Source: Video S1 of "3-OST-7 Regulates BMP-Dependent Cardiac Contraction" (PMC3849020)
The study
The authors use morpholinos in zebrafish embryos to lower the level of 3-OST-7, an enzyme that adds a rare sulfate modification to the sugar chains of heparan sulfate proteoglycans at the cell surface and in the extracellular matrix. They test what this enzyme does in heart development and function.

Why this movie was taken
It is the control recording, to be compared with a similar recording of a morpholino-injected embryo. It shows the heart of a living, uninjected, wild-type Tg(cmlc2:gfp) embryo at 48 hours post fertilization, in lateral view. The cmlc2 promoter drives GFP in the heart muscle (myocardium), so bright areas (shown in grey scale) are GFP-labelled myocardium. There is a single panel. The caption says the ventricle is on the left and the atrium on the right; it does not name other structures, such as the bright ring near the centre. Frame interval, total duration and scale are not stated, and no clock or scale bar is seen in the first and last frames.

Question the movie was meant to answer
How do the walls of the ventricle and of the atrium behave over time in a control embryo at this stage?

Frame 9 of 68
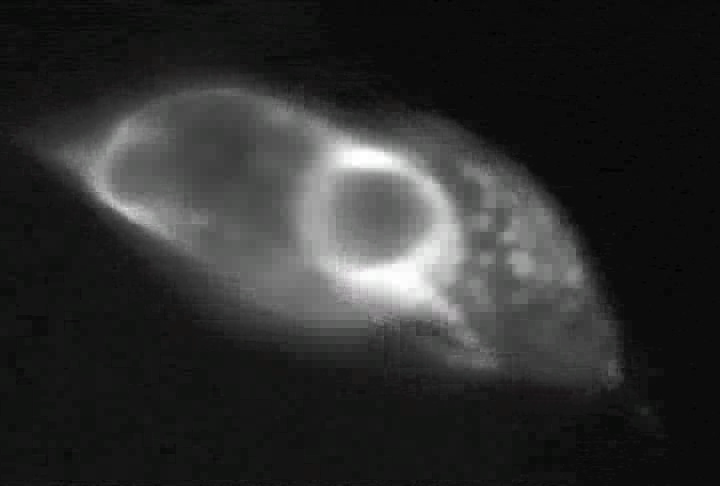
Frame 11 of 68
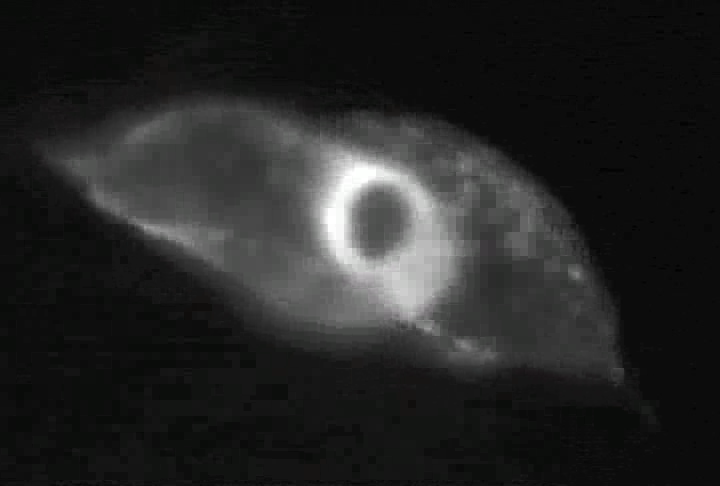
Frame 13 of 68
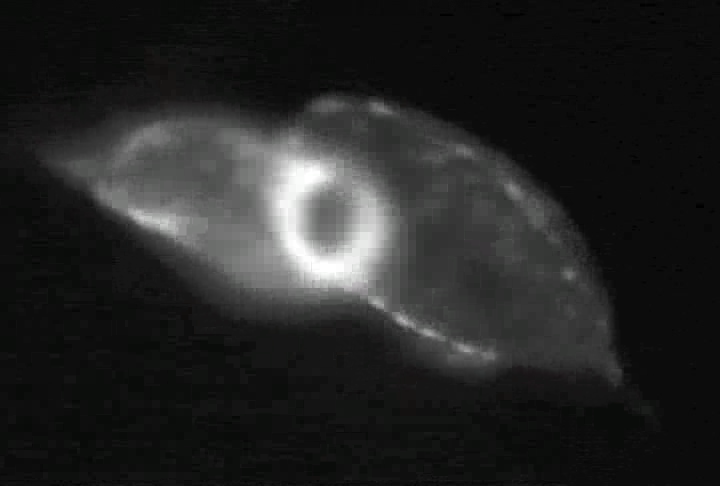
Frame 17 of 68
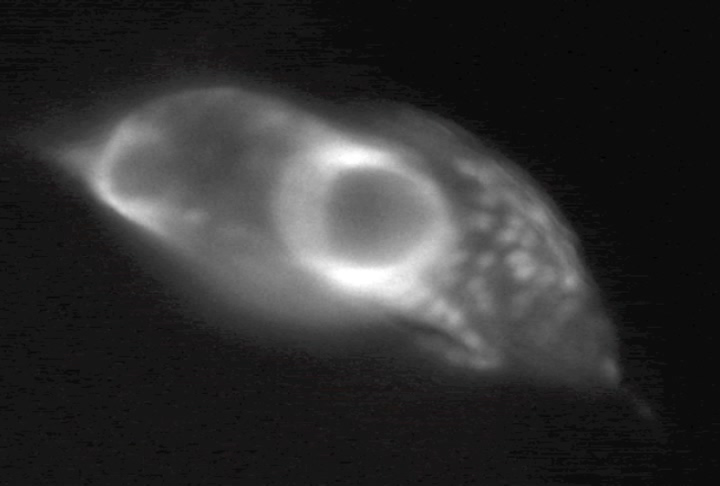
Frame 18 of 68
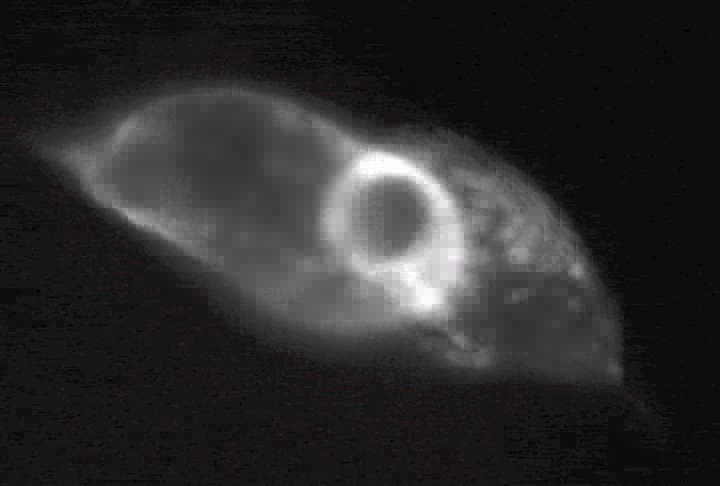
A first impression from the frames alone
The canal follows different paths out and back: its opening is wide on the way toward the atrium and narrow on the way back through the same place. Seen: in frames 9 and 20 the collar's ventricular edge is in about the same place, and likewise in frames 17 and 4 or 37. The opening is much larger while the canal moves toward the atrium (9, 17, 42) than while it returns (4, 20, 37, 45). By eye, its width along the heart axis roughly halves and its height drops by about a fifth to a quarter. Inference: this argues against the notes' main alternative, that tilt during transport explains the size change, because similar position should give similar apparent size. Muscle tone, passing blood or pressure must add a phase-dependent term. The height change is modest enough for myocyte shortening. The larger width change probably mixes constriction with tilt or axial squeezing. A sphincter-like canal would limit backflow before leaflets exist.

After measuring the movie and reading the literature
Heart's middle passage: wide going, narrow coming back
In one two-day-old zebrafish heart, the muscular ring between the chambers looks wide as it swings toward the atrium and narrow as it returns through the same place, which fits the already described opening and narrowing of this passage during each heartbeat.

As the heart of this one control embryo beats, the bright ring between the chambers, very probably the atrioventricular (AV) canal, swings about 90 pixels between ventricle and atrium. The first reader saw that its opening is large on the way out and small on the way back. That holds: in 10 of 10 measurable outward frames, from 8 of 8 beats, width, height and ridge height all exceed the returning ring at the same place, and 8 of 8 beats draw the loop in the same direction. In frame 17 the opening is 85 by 91 pixels going out against 54 by 71 coming back. Matched on the ventricular edge, width falls about 41% and height 23-25%.

What could not be tested comes first for the cause: there is no depth, no blood label and no pressure, so true circumference, tilt and active squeezing are unmeasured.

The obvious artefact is exposure. The outward stroke lasts little more than one frame and several wide frames hold several positions. In the least blurred end frames the difference is smaller, 15-17% in width and 10-14% in height. But smearing a rigid ring makes its inner opening smaller, and defocus shrinks the opening without reducing ridge height as seen. Deblurring failed mid-stroke.

The reader's inference is partly sound. Position alone cannot explain the size, but tilt may differ between the strokes and probably adds to the width change. The height change is harder to explain by tilt about one axis. The ring also enlarges before the outward stroke while its centre moves only 6-16 pixels, in 8 of 8 beats. The simplest reading is a canal that is open during ventricular filling and narrows during ventricular contraction. Whether its own muscle squeezes, or it is pulled and stretched passively, is open.

In the single morphant movie, rim height stays within 93-97 pixels in 11 of 12 phase bins and width varies about 10%. That fits either cause, and the tracking there was coarser, after two other trackers failed.

The source paper does not report it: Fig 1C,D gives two stills without ring measurements, and the model labels AV muscle noncontracting. The physiology is in print: AV junction diameter over the cycle at 56 hpf (PMC8779957) and sphincter-like action of the embryonic AV canal (PMC6463132). What is left as new is a plot of ring size against position in one embryo. Interest is low; the 'noncontracting' label beside a visibly narrowing ring would merit gated 3D imaging with blood labelled.

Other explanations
1) Tilt alone (about 0.12). For: width changes more than height (35-42% vs 20-25% mid-stroke); tilt can itself differ between the strokes, so the reader's inference from equal position is not strict. Against: tilt about one near-vertical axis leaves height unchanged, yet height and ridge height drop in 10 of 10 frames. A second phase-dependent tilt axis is not excluded.
2) Motion blur or multi-position exposure (<0.05 as sole cause). For: visible in outward frames, and the effect is smaller in less blurred end frames. Against: simulated blur shrinks the opening.
3) Defocus (about 0.05 as sole cause; may contribute). For: widefield, and strong simulated defocus shrinks the inner opening. Against: ridge height stays 116-119 px under simulated defocus of the wide ring, not ~103 as seen.
4) Passive distension by blood and atrial pressure, or ventricular traction, instead of AV muscle tone (about 0.45). For: widening coincides with filling; the ring changes little in the one morphant whose ventricle barely moves. Against: nothing decisive; not separable here.
5) Segmentation error (<0.05). Contours follow the ring in most displayed frames; return scatter is under 1 px for the inner opening.

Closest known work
Nearest: PMC8779957 (opened): AV junction flow-field diameter across the cardiac cycle in control zebrafish at 56 hpf (n = 4 in Fig 4A), mean maximum 34.7 µm, with opening and closing dynamics. Same: AV passage diameter depends on phase. Differs: 56 not 48 hpf, flow lumen not GFP ring, no plot against canal position. Its figure was read by caption and text, not seen.
PMC6463132 (opened): review stating that the embryonic AV canal controls flow by opening and closing with a sphincter-like action, as valves do. Same: the proposed function. Differs: a general review, no position loop.
PMC2773122 (opened): zebrafish AV canal retrograde flow at 36-58 hpf, before valves; canal diameter measured every ten frames. Differs: flow, not ring shape.
PMC3751826 (opened) and PMC8284633 (opened): flow and wall motion near the AV canal; no diameter loop in the passages read.
Scherz et al. 2008, cited in PMC2773122, was not found in the open collection and not read.
Left as new: only the plot of ring size against position in one 48 hpf embryo.

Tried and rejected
Temporal deconvolution by telescoping differences and regularised inverse filter: noise or failed contours mid-stroke. Interlace check: similar row-difference ratios in slow and fast frames, 0.56-0.61. Ridge width rejected because blur inflates it. Morphant: automatic contour failed in many frames, and free or fixed-window peak trackers jumped between features; constrained rim tracking used instead. No frame rate or scale is given for this movie, so no times or micrometres are claimed for it.

